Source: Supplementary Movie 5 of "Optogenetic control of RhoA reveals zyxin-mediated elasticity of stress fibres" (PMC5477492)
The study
The authors use light to activate RhoA, a regulator of actin and myosin contractility, in chosen parts of adherent fibroblasts, and study force generation and cytoskeletal mechanics. Blue/violet light (405 nm) recruits a RhoA-activating protein (the DH domain of the GEF LARG) to the plasma membrane.

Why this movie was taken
It tests repeated activation in one NIH 3T3 fibroblast carrying the optogenetic probe, on a fibronectin-coated polyacrylamide gel (shear modulus 8.6 kPa). After an initial steady-state period, the cell was given three 15 min activations in regions of increasing size, with rest periods between. White boxes mark the illuminated region. The single panel is a traction stress map calculated from displacements of fluorescent beads in the gel; the cell itself is not shown. Colour gives stress magnitude, presumably blue low to red high (no colour bar in the frames seen). The printed clock is h:min:s, from 00:00:00 to 01:15:40 over 195 frames (about 23 s apart on average). Scale bar 10 µm.

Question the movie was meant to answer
Do the traction stresses change during and after each local RhoA activation, where, and does the size of the region matter?

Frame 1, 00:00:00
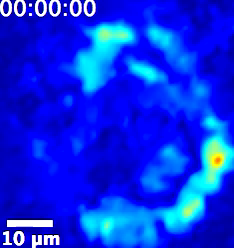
The fibroblast is already pulling on its substrate before any light is given. Myosin II slides actin filaments in stress fibres and the cortex, and integrin-based focal adhesions pass that tension to the fibronectin-coated gel, whose bead displacements yield this traction map. In fibroblasts generally, RhoA sets the tension: through ROCK it raises myosin light-chain phosphorylation, and through formins such as mDia it promotes actin assembly. Here light will recruit the LARG DH domain to the membrane to load RhoA with GTP locally, testing whether force rises only there or also at distant adhesions, whether it relaxes in the dark, and whether a larger region gives more.

No activation box is present, so this is baseline contractility; one frame cannot show whether it is steady. Stress is concentrated in discrete patches along a broken arc, probably adhesion clusters near the cell margin, with one dominant site on one flank. The enclosed interior is mostly quiet, as expected if pulls along stress fibres balance between their ends, though a few weaker inner patches suggest adhesions beneath the cell body. The side opposite the strongest site carries almost no stress; without the cell outline, it could be weakly adherent cell or bare gel.

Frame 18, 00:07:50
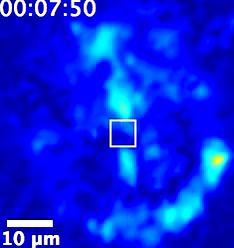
The fibroblast responds within about 40 s to its first local RhoA activation. The box, roughly 6 µm wide and in quiet cell interior, is present from 7:10; the first faint tracks appear beside it at 7:30, and by 7:50 moderate traction flanks it on two opposite sides. Recruited LARG DH domain is probably loading RhoA there, and ROCK-driven myosin II shortens the local actin network. The box itself stays low, as expected if the gel is pulled inward from both ends, though the map shows no directions. So fast a rise favours loading of existing fibres and adhesions over building new ones.

The patch near the upper margin, about 20 µm away, also steps up in the first 20 s of light, which would fit a mechanical link along stress fibres. However, it had been strengthening slowly since about 5:00 in the dark, so light explains at most part of the gain. The flank site, still the strongest, does not gain, so the response is directional rather than cell-wide.

Before the light, traction fell over the first three minutes, especially along the upper arc, and then levelled off.

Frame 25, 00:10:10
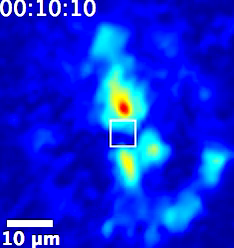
The fibroblast keeps building tension around the activated zone, and the load becomes more local. Three sites about 5-8 µm from the box centre carry it: the two opposed sites strengthen throughout, and a third to one side intensifies by 8:10. The strongest rises fastest in the first minute and is still climbing at 10:10, so contractility has not plateaued after about 3 min of light. Sustained RhoA-ROCK signalling is probably recruiting and activating more myosin II; in another fibroblast of this study, labelled myosin accumulates in the lit strip over several minutes. Continued force build-up by motors already active would look similar here.

Meanwhile the rim as a whole loses load, most clearly at the distant flank site and the lower arc. Interior adhesions may be taking up load that those fibres carried, or the baseline decline may be continuing; the map cannot separate these. The quiet side gains nothing.

The upper margin patch peaks at about 8:10 and then eases, but stays above its level before the light. The evidence that force reaches it, about 20 µm away, is therefore weak rather than absent.

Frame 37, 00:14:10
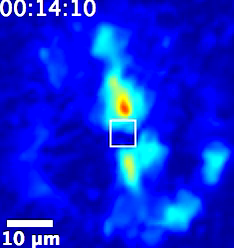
The fibroblast's local contraction peaks and begins to ease while the light is still on. The strongest site beside the box builds until about 11:30-12:10, some 4-5 min into activation, then falls below its 10:10 level by 14:10. The opposed site weakens over the same last two minutes, as expected if both anchor the same contractile network and its tension drops. The third site fluctuates before fading.

Because the peaks stay in place, the adhesions have probably held rather than slid or detached. RhoA inactivation by GAPs or myosin phosphatase activity could be catching up with the input; fibre lengthening or actin turnover could also shed tension. Traction alone cannot distinguish these.

The lower arc recovers slightly by 14:10, so some load may be passing back to peripheral adhesions. Faint stress on the quiet side changes shape near background level, hinting at weakly adherent cell there, but is too weak to count as a response.

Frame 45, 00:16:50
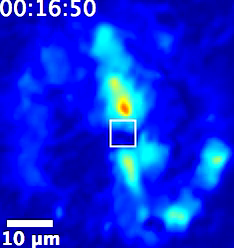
The fibroblast now holds local tension close to a plateau, about 9 min into activation, while its peripheral adhesions take on more load. The strongest site beside the box eases only slightly and its opposed partner barely changes, so RhoA-driven myosin activation is probably near balance with inactivation and fibre relaxation. Both peaks stay in place, consistent with adhesions that are still holding.

The distant flank site and lower arc strengthen gradually, most clearly from about 15:50. That argues against an uninterrupted baseline decline as the cause of their earlier weakening. Tension may be redistributing through the actin network, but the inner sites lose too little to show a simple handover; spread of active RhoA or spontaneous adhesion fluctuations could also contribute.

On the quiet side, faint stress persists and joins into a curved band. This strengthens the earlier hint of a weakly adherent cell margin there rather than bare gel, though it remains near background.

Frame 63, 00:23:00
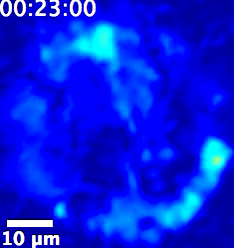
The fibroblast drops its light-driven tension about half a minute to a minute after the activation ends. The box is present at 21:50 and gone at 22:00. The three sites beside it are only slightly weaker at 22:30, then fall to near background by 23:00. Their joint loss suggests that a shared contractile network relaxed rather than that adhesions failed one by one. GEF must leave the membrane, GAPs inactivate RhoA and phosphatase reverse myosin phosphorylation, which could account for the lag. High traction here therefore needs continuing RhoA input; elastic recovery of stress fibres could help unload the gel once motors let go.

During the preceding five minutes of light, the strongest site eased while a second peak, about 11 µm from the box centre, strengthened to match it. The upper margin, further along the same track, also strengthened and broadened. Load therefore spread outward from the box over minutes, better support for transmission to that margin than the first minute gave.

After release the upper margin loses a little and the lower arc near the flank some, but both stay loaded, as does the flank site, so baseline contractility survives. A small focus where the formerly quiet side meets the lower rim also persists, further supporting adherent cell there.

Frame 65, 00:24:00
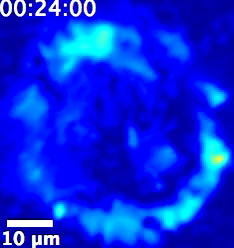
The fibroblast shifts back toward pulling through its margin in the first minute or so after losing the inner contraction. The remaining weak interior tracks mostly fade by 23:30, while load builds stepwise around the rim. The largest gains are on the formerly quiet side, where the curved band and its shoulder next to the upper margin strengthen clearly, and at the corner where that side meets the lower rim. A focus about 14 µm from the flank site grows from barely detectable to distinct. The flank site and the middle of the lower arc rise only slightly, and the lower arc near the flank does not change.

Because margins on opposite sides rise together, the gain probably reflects tension carried by peripheral and spanning actin bundles, with forces balancing between their ends. Loss of the inner contraction may let these bundles take up load again; residual active RhoA or myosin away from the former box could also contribute. A reconstruction or focus change could mimic a modest rise, but would not readily explain the interior tracks fading.

An inner patch between the former box and the flank site strengthens toward the level it had before the light, so some inner adhesions reload as well. The curved band now makes a cell margin on that side the likelier reading.

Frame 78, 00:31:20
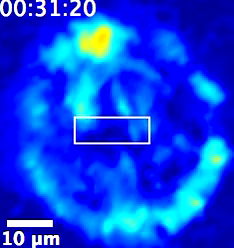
The fibroblast contracts again under a second, larger activation, so the first one did not exhaust or damage its contractile machinery. The box, now about 16 µm wide, is already present at 30:40 while the interior is still quiet. One track above it appears by 31:00, and by 31:20 two main tracks between it and the upper margin carry load, with a weaker, diffuse band linking it to the lower arc. This rise within 40 s again favours myosin II pulling on existing actin. Load reaches a wider area than in the first minute before, although the new position also selects different fibres.

The middle of the lower arc strengthens in the same steps, about 17-20 µm away, which supports long-range force transmission. A persistent inner patch beyond the box breaks up as contraction starts, perhaps because the new pull opposes its old one.

In the dark before this, the cell did not simply rest. From 24:00 to 30:40 the rim kept gaining load until it formed a nearly closed ring, and the upper margin, building clearly from 27:00, overtook the flank site. Spontaneous tension or adhesions strengthened by the first activation could explain that, so the second activation starts from a higher rim baseline than the first.

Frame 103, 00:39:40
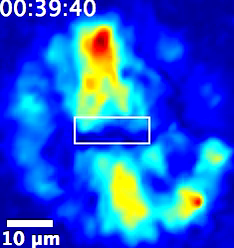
The fibroblast is now channelling its tension into a cell-spanning axis through the activated zone, and the response is still growing about 9 min into the light. Tracks just above the box load first, at 32:40-35:40, then ease as stress builds toward the upper margin, whose peak, about 20 µm from the box centre, climbs from 34:00 onward. The band below strengthens more slowly. As in the first activation, load shifts outward, probably as RhoA-driven myosin pulls along continuous fibres and their end adhesions take up tension; adhesion strengthening or spreading RhoA could contribute.

A lower-flank focus about 24 µm away intensifies steadily until about 37:00, then levels off. Its rise, with the upper margin's surge under light, supports long-range transmission better than the earlier note allowed. Meanwhile one off-axis margin patch nearly vanishes by 34:00 and the far part of the lower arc weakens, suggesting that tension redistributes rather than rising everywhere.

Higher, more extensive stress than before fits a size effect, but box position and prior activation also differ.

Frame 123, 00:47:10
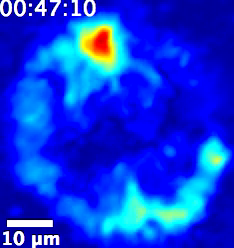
The fibroblast keeps tightening its axis until late in the second activation, then loses most of the inner tension within about a minute of release. The box is present at 45:20 and gone by 46:10, when the inner tracks are still largely loaded; by 46:40 they have weakened clearly, and by 47:10 the tracks above the former box and the inner part of the band below have mostly collapsed. This repeats the first release, lag included, so high inner tension again depends on continuing RhoA input, probably because GAPs and myosin phosphatase act once recruitment stops.

Before release, the upper-margin peak broadens and reaches the top of the map, so its further gain is hidden. One track beside the box also regains strength while its neighbour goes on easing, so the axis was reloading selectively along its length. The lower-flank focus weakens by about 41:20 and then holds lower, spreading toward the lower arc, probably as load shifts among adhesions.

After release, the upper margin falls but remains strongest, perhaps through its pre-existing tension or strengthened adhesions. The lower rim toward the opposite flank regains some load, restoring a nearly continuous peripheral pattern, although the rim in total still eases; as before, some peripheral bundles may regain load when the inner contraction stops.

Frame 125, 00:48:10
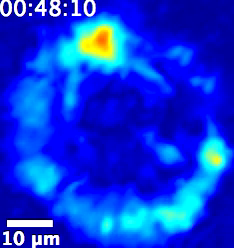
The fibroblast finishes relaxing its inner network while tension returns to parts of its rim and a few inner adhesions. Most of the change comes by 47:40: the inward tracks below the upper margin fade, and the spike above the lower arc collapses. The upper-margin peak falls more slowly, in both steps, and stays put. Release is therefore quick in the interior and slower at this end adhesion, perhaps because residual myosin activity or other bundles still load it.

Unloading is not uniform. One narrow inward track near the opposite flank regains some load in the second step. An inner patch about 10 µm from the flank site strengthens in both steps, as do the corner where the opposite flank meets the lower rim and weak foci on the margin between the upper margin and the flank site. This resembles the first release and supports tension passing back to fibres that the activated axis had unloaded or opposed, though spontaneous adhesion fluctuations remain possible. The middle of the lower arc weakens, however, so the recovery is selective and does not involve the whole rim.

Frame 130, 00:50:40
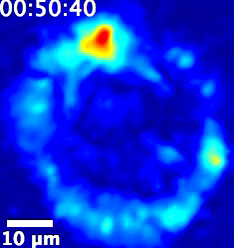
The fibroblast has settled into pulling mainly at its rim, and the upper margin regains tension without light. With no activation box present, its peak stays in place, dips slightly by 48:40, then climbs from about 49:10 to 50:40, and load spreads along the margin toward the opposite flank. The interior remains quiet, so this is unlikely to be renewed contraction of the activated zone. More probably, peripheral or margin-anchored stress fibres carry this site, through baseline myosin activity or an adhesion strengthened during activation. The decline in the previous note was therefore not the start of a steady slow relaxation.

Elsewhere the rim redistributes. The upper part of the opposite flank strengthens, while the corner below it loses load and narrows by 49:40, and the lower arc near the flank site weakens gradually. The corner's earlier gain was thus short-lived, which weakens the case for it as lasting recovery and favours tension shifting among neighbouring adhesions, or local adhesion turnover. The inner patch near the flank site largely holds.

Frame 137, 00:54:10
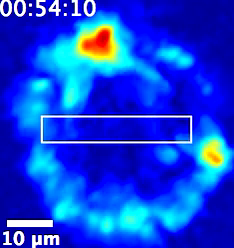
The fibroblast contracts for a third time, and a wider activated strip now loads both inner tracks and distant rim adhesions. The box, about 32 µm long and nearly spanning the cell, is absent at 53:10 and present at 53:50 with little response yet. Within the next 20 s, the track on its upper side strengthens sharply, a weaker one appears beyond it, and the dominant flank site jumps. The middle of the lower arc also rises, some 16 µm from the box edge, while the strip itself stays quiet. RhoA-driven myosin is probably pulling existing fibres anchored outside it.

The flank site did not rise with the first activation, so it was not at its limit; the strip, ending about 7 µm away, probably engages fibres anchored there. That favours region placement as well as size.

The upper margin, the foci on the margin between it and the flank site, and the lower part of the opposite flank were already strengthening before light, whereas the lower arc near the flank site had weakened, so baseline redistribution complicates their readout.

The flank site is no longer the strongest at rest, since the upper margin already exceeded it, but it gives the sharpest distant response to this strip.

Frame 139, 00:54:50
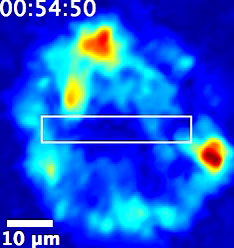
The fibroblast is now contracting along the strip's length as well as across it. The flank site keeps strengthening, mostly in the first 20 s, and reaches the top of the map by 54:50; a focus on the opposite flank, about 36 µm away, rises in both steps. These adhesions beyond the strip's ends may anchor one loaded actin network, with RhoA-driven myosin II tensing it from within the strip; separate local pulls would look similar.

Load also grows across the strip: the track above it strengthens and lengthens toward the upper margin, diffuse stress spreads beside it, and the lower arc's middle broadens inward. A faint band now crosses the strip near the flank site, so it is no longer uniformly quiet.

The upper-margin peak dips slightly, the rim between the opposite flank and the lower arc weakens, and part of the paired focus between the upper margin and the flank site fades. The inner patch near the flank site does not lose load; it blends into the rising stress around it. The contraction is therefore widespread but selective, probably because new pulls oppose or unload some older ones.

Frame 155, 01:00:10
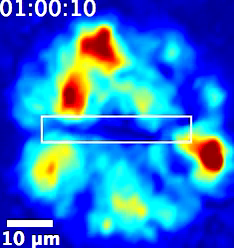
The fibroblast loads its network in two phases: inner anchors within about two minutes of the strip appearing, then the far upper margin over several minutes. The track about 5 µm above the strip surges and by 55:50 reaches the top of the map, where further change in its peak is hidden; the stress around it keeps rising until about 59:00. The upper margin, some 15 µm from the strip, stays slightly low until 56:30, then climbs, fastest between 58:30 and 59:10, as stress fills the gap between them. RhoA-driven myosin is probably tensing connected fibres, with end adhesions taking load as the bundle tightens or they strengthen; spreading RhoA could also explain the delay.

The flank site stays at the top of the map and enlarges. The opposite flank and lower arc also load, broadening toward the strip, and foci between the upper margin and the flank site strengthen, consistent with nearly cell-wide contraction. A patch beside the strip's far end rises early, then fades, so local redistribution continues. The upper margin's earlier dip was temporary, not lasting unloading. This wider response fits a size effect, though strip placement and activation history also differ.

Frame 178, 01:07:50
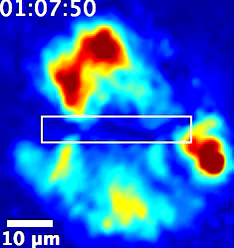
The fibroblast keeps contracting to about 14 min into the third activation, but its weaker peripheral adhesions now appear to give way, and load gathers at fewer, stronger sites. Between the upper margin and the flank site, both foci decline from about 1:00:40 and are nearly gone by 1:05:10, while a band beside the flank site strengthens by 1:06:30. On the opposite flank, faint outer stress recedes, and an inner focus intensifies, shifts about 3-4 µm inward and merges with the strong track above the strip by 1:07:50.

That moving focus differs from the first activation's fixed peaks. It suggests adhesions sliding or turning over as RhoA-driven myosin draws in the margin. In other cells, myosin build-up and higher traction beside an adhesion precede its inward sliding (PMC11217342). Transfer to existing inner adhesions would look similar without the cell outline.

The upper track and margin join into one continuous band, and the lower arc's middle broadens modestly. Below the strip, the opposite flank's focus loses its peak and narrows to a streak reaching inward toward the strip. The earlier "nearly cell-wide contraction" therefore became increasingly selective, with only a small drop in overall traction.

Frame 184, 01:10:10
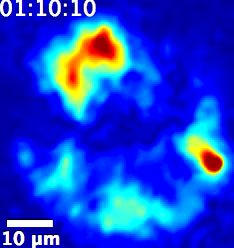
The fibroblast relaxes after its third activation, again after a short delay. The strip is last marked at 1:08:30 and gone by 1:08:40, yet the inner tracks stay nearly as loaded until 1:09:10, then weaken together by 1:09:40 and further by 1:10:10, when almost half of the inner load has gone. GEF leaving the membrane, RhoA inactivation by GAPs and myosin dephosphorylation must probably happen in turn before motors let go. In another fibroblast of this study, the recruited GEF loses most of its enrichment within about 40 s of light-off, so the later steps probably set much of this pace.

Fading is strongest in the diffuse stress beside the strip; the upper track, lower arc and opposite-flank streak also drop. The upper margin and flank site shrink but keep peaks at the top of the map, so their true loss is hidden. The inward-shifted focus fades without moving back, more consistent with adhesion remodelling or load transfer than elastic stretch.

A focus on the margin above the flank site has strengthened by 1:09:10, before most of the inner load is lost, and then holds. It may take up tension as release begins, but the timing does not show a simple handover from the interior.

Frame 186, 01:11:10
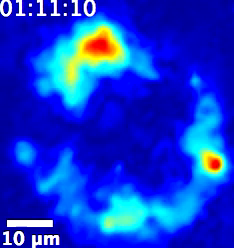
The fibroblast goes on releasing its light-driven tension, now including the strongest anchors, and its interior reaches the low level it had before the strip. By 1:11:10 the upper margin and flank site have both dropped below the top of the map, so their unloading, hidden before, is now visible. The band running inward from the flank site loses most in the first 30 s, while the flank site itself and the upper margin ease over both steps. Falling RhoA-ROCK signalling and myosin dephosphorylation probably let the shared network slacken, with baseline or residual myosin activity keeping these adhesions loaded.

Stress retreats toward the rim: weak inner patches vanish and the lower arc thins from its inner side, yet its outermost focus holds. The upper track fades in place, further support for remodelled or newly loaded adhesions rather than elastic stretch.

Small foci at the opposite flank and beside the upper margin strengthen modestly, and the one above the flank site persists. As after earlier releases, some rim adhesions appear to regain load, but others, such as the opposite-flank streak, lose it.

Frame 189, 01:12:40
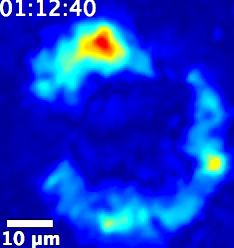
The fibroblast is completing its relaxation about four minutes after the light went off, and tension settles into a peripheral ring, broken on the opposite flank, around a quiet interior. The inner track below the upper margin fades and shortens, mostly by 1:12:10. The flank site falls in each of the first two steps, then nearly levels off, while the upper margin's peak narrows early and holds. These anchors unload more slowly than the interior did, probably because rim bundles keep them under baseline or residual myosin tension.

The isolated outer focus on the opposite flank behaves differently. It persists to 1:11:40, almost vanishes by 1:12:10 and is gone by 1:12:40. A loss that abrupt suggests an adhesion letting go or its fibre slackening; stress alone cannot separate them. Its modest gain in the last note was therefore not lasting recovery. A focus about 14 µm away on that flank strengthens meanwhile, and the band along the margin above the flank site gains load, consistent with redistribution among rim adhesions.

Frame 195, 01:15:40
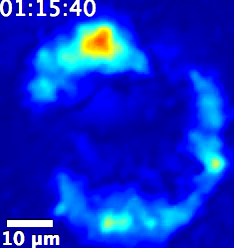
The fibroblast settles into slow, rim-based pulling, with the interior near background seven minutes after the light went off. The fast loss of light-driven tension is over; what remains is a gradual decline at the strongest anchors. The upper-margin peak holds until about 1:14:10 and then drops slightly, while the flank site resumes fading in small steps. Residual myosin activity may be running down there, or adhesions and their fibres may be remodelling. The last inner spur below the upper margin also fades.

The lower arc's main focus holds, consistent with baseline myosin tension. At the opposite flank's lower corner, the outer streak weakens while a small focus about 6-7 µm away appears by 1:13:40 and persists, suggesting local load transfer between adhesions.

Across all three activations, inner traction was reversible, but the rim did not return to its original pattern. The flank site ends near or slightly below its level before the first light, whereas the upper margin ends far above its own and now dominates. The opposite flank is left with a gap where its outer adhesions lost load during and after the third activation. Activation history or spontaneous adhesion turnover could explain these changes.

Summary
The fibroblast makes traction by pulling actin bundles against integrin adhesions on the gel. Recruited LARG DH domain probably loads local RhoA with GTP, and ROCK-driven myosin II then tenses actin bundles and end adhesions that are already there. Before light, stress lay mainly along the rim, falling over the first three minutes.

The first activation (box seen 7:10-21:50) loaded nearby interior sites within 40 s, while the rim at first lost a little. The strongest site peaked at about 11:30-12:10, then eased as load spread outward to the upper margin. The second (30:40-45:20) tightened an axis from the upper margin to the lower arc. The third (53:50-1:08:30) loaded inner anchors and the flank site early, and the upper margin mainly after 56:30. Later, several weaker sites faded.

Inner tension outlasted each light-off by about half a minute, then fell: by 23:00 after the first, mostly by 47:10 after the second, and over about two and a half minutes after the third. GEF loss, RhoA inactivation and myosin dephosphorylation in turn would predict this. In the dark after the first activation the rim gained load, so rest was not inactive. By 1:15:40 the interior was quiet and the rim still pulled.

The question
The movie answers timing and place clearly, and region size only partly. Traction rises during each activation, mostly beside or beyond the box, while stress inside stays low, as expected if the gel is pulled from opposing ends (7:50, 31:20, 1:00:10). Inner stress falls after light-off (22:30-23:00, 46:10-47:40, 1:09:10-1:11:10), but the rim does not regain its starting pattern.

Larger regions gave stronger, wider responses. For boxes about 6, 16 and 32 µm long, mean stress within 13 µm of the cell centre rose by about 13, 23 and 24% of the map's range at its peak. At the same moments, stress further out changed by about -2, +5 and +11%. The smallest box therefore acted locally, and the larger ones also loaded the rim. In fibroblast microtissues, wider stimulation likewise raises stress (PMC9911700). However, box position, fibre engagement, starting rim tension and activation history changed too, only one cell is shown, and there is no dark-only or unresponsive-probe control. The strongest sites reach the top of the map in the second and third activations, so the scaling itself cannot be measured.

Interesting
First, parts of the rim gained load as or after inner contraction ended. After the first release the rim rose until 30:40 without light, above its level before any activation. Peripheral bundles may share or oppose inner tension, or activation may leave adhesions strengthened. Confidence is high for the first rise but moderate for a link to release: after the larger activations the rim fell in total and only some sites gained. Test: image actin and traction vectors together, and cut rim bundles by laser during release.

Second, the upper margin replaced the flank as the dominant resting site by about 28:00-30:40, and again regained tension without light (49:10-50:40). The flank ended near its starting level, so the switch comes from gain at the upper margin. Activation may have strengthened its adhesions, or ordinary turnover may have favoured it. The switch is clear, the cause uncertain. Other cells return to baseline strain energy after a brief RhoA pulse (PMC9989885), so long or repeated activation may matter. Test: follow paxillin and zyxin in repeatedly activated and unstimulated cells, randomising region order.

Third, a focus on the opposite flank moved 3-4 µm inward and merged with an inner track by 1:07:50, then faded without returning. Adhesions may have slid or turned over, or load may have passed to existing inner ones. Confidence in the shift is fairly high, in the mechanism low. Test: track labelled adhesions with a membrane marker during long activations, with and without ROCK inhibition.

